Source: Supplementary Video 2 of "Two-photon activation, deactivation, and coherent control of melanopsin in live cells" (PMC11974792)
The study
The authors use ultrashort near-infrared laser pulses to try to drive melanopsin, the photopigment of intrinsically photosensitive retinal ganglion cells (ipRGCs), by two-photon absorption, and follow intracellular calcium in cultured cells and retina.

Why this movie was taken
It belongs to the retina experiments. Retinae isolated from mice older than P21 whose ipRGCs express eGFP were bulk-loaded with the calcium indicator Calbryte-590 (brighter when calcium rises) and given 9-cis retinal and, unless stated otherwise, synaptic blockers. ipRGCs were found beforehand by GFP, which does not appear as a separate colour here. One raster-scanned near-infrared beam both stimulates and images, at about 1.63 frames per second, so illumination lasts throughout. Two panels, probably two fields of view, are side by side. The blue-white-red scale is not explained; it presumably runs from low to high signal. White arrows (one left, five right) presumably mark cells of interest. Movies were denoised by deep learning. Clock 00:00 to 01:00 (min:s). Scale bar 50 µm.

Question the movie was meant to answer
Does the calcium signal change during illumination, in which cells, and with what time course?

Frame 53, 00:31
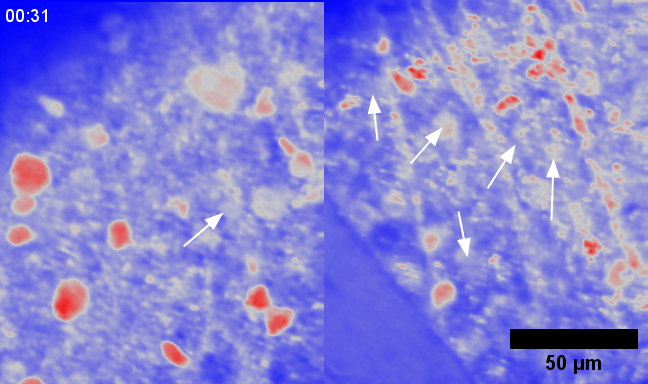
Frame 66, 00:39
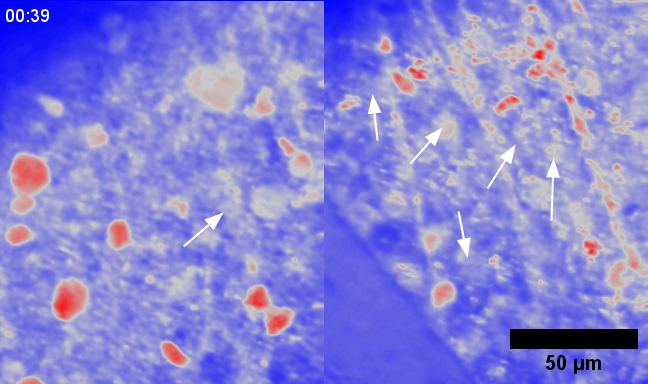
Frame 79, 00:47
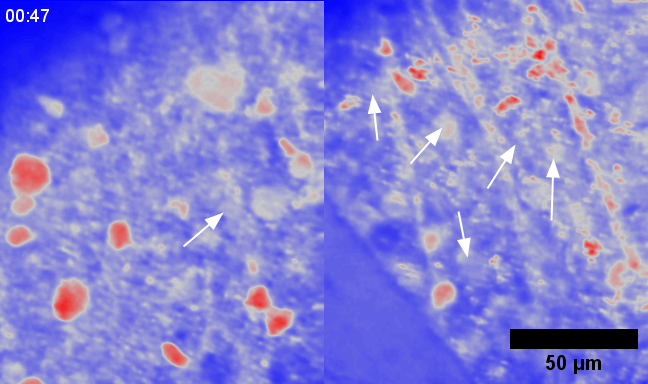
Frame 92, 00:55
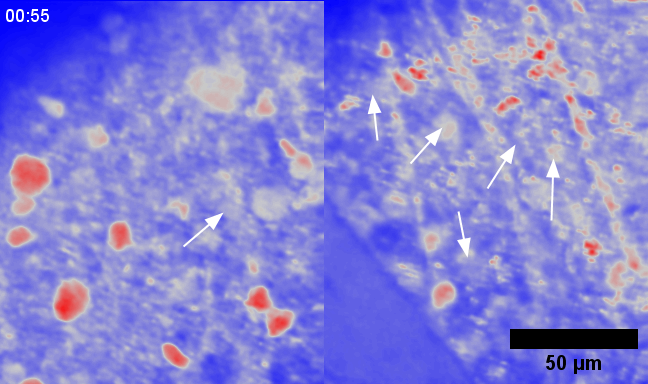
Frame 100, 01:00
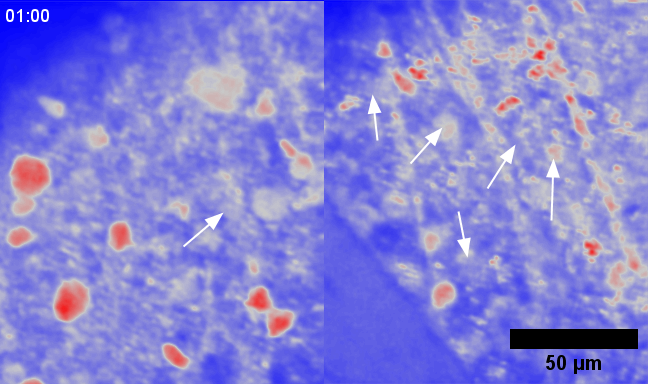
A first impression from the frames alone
A marked soma that had faded rises again late and is still climbing when the movie ends. Frames: this soma falls to a pale patch, then from about 00:53-00:54 ramps up by about 7% over the soma and 11% at its centre until 01:00, against slowly falling neuropil and with its outline in place. Inference: bleaching cannot restore signal, so at least this cell can raise calcium under the beam; renewed spiking, recovery from adaptation or block, store release or a very late light response are possible. A slow ramp beginning nearly a minute into constant illumination is unexplained by the background. The regained patch looks broader and less pointed than at 00:00, so a small axial shift needs excluding.

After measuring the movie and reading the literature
One faded retinal cell brightens again late
One of the marked cells in the mouse retina, dimmed under a steady infrared beam, regains about two fifths of its lost calcium-dye signal at the end of the recording, a rise the authors already plot (Fig. 5F, Cell 3) but do not discuss.

What could not be tested comes first: there is no reference channel, z-stack, raw movie, drug or repeat trial. That this brightening is calcium, and what causes it, is therefore inferred.

What is seen is clear. Most marked cells fade under the scanning infrared beam and stay faded. One, at the rightmost arrow, falls about 16% and from about frame 88 climbs again by 5-9%, depending on the size of the region, with a peak near 11%; it is still climbing in the last frame. It is 1 of 5 measurable marked cells. The other four change by -1.3% to 0%, and none of 15 unmarked somata rises by more than 5% (one rises 3.6%). A moving object spoils the sixth arrow. Discs elsewhere in the right field never exceed +5%, against +10% here. The blank area is flat and frames are not repeated.

A focus shift is the main worry and is not fully excluded. Against it, lateral movement near the soma has almost stopped by then (about 0.1 pixel in the last 20 frames), and neighbouring tiles keep their texture. For it, the recovered patch lies in the centre and lower-right of the soma, about 1.7 µm from where most signal was lost, and texture just above the soma loses about 5% of its sharpness over the same frames.

The decisive point is the source paper. By position, Cell 3 in Figure 5E is this cell, and its trace in Figure 5F turns up near 108 s, from about -18% to -9%. Denoising is described only for the videos, so that trace is probably undenoised (inference). The text reports only the initial rise and decay.

The figure also changes the timing. It spans about 122 s, the movie clock only 60 s, yet the upturn occupies the last eighth of both. The clock is probably about twofold short, so onset is nearer 105-110 s than 53 s (inference).

The simplest account is ordinary activity of one neuron, since spontaneous spiking raises calcium in isolated ipRGCs. A laser-driven rise has a precedent in other cells, and two of three melanopsin-expressing HEK cells dip and re-rise at 50 mW, but from about 20 s. No other measurable marked cell responds late, and this one shows no visible GFP. Returning signal shows that bleaching alone cannot explain the whole trace; it does not prove that the earlier fall was calcium. The finding is real, single, and already plotted.

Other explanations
1) Small axial or private movement, or an overlapping object entering focus: about 13%. For: offset gain; about 5% local loss of sharpness. Against: lateral drift nearly finished, abrupt onset, other marked cells flat. Not excluded.
2) Beam-driven rise (cumulative photothermal or phototoxic load, ~50 mW): about 13%. For: femtosecond pulses evoke calcium oscillations in GH3 cells (PMC2324058). Against: 4 of 4 other measurable marked cells under the same beam do not rise.
3) Late or renewed melanopsin response, or recovery from adaptation: about 10%. For: the authors treat the cell as an active ipRGC; in Supplementary Fig. 13, 2 of 3 melanopsin-expressing HEK cells dip and rise again at 50 mW. Against: that re-rise begins near 20 s, not at about 105 s; no visible GFP; none of the other measurable marked cells does it.
4) Denoiser, colour-scale or ROI artefact: about 4%. Against: grey copy, flat blank and Fig. 5F agree.

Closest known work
Nearest: PMC11974792 (source, opened), Fig. 5F Cell 3: same cell, same rise, plotted without comment. Nothing is left as a new observation; only the measurement of its locality and the clock mismatch are added here. PMC3146487 (opened, passages): non-evoked calcium elevations from spontaneous spiking in isolated ipRGCs; differs in isolated cells and visible-light stimuli. PMC2324058 (opened, passages): a focused 15 ms femtosecond exposure starts calcium oscillations in GH3 cells; differs in cell type and prompt onset. PMC4271233, PMC8648817, PMC10712949: openings only, not opened. The Caval-Holme work cited by the source did not come up in my search and was not read.

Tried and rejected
Display rescaling (blank flat). Repeated frames. Lateral drift (registered). Field-wide late event (0 of 4 other measurable marked cells and 0 of 15 unmarked somata rise by more than 5%). Top-left arrow: late +9.2% and earlier swings to +16% set aside because a bright object moves through it. Focus change was tested and NOT fully rejected: neighbouring tiles are stable, but texture just above the soma changes slightly. Reading the movie clock literally against Fig. 5F: no upturn is plotted for Cell 3 at 53-60 s, and Cell 2's decline fits a stretched clock better.

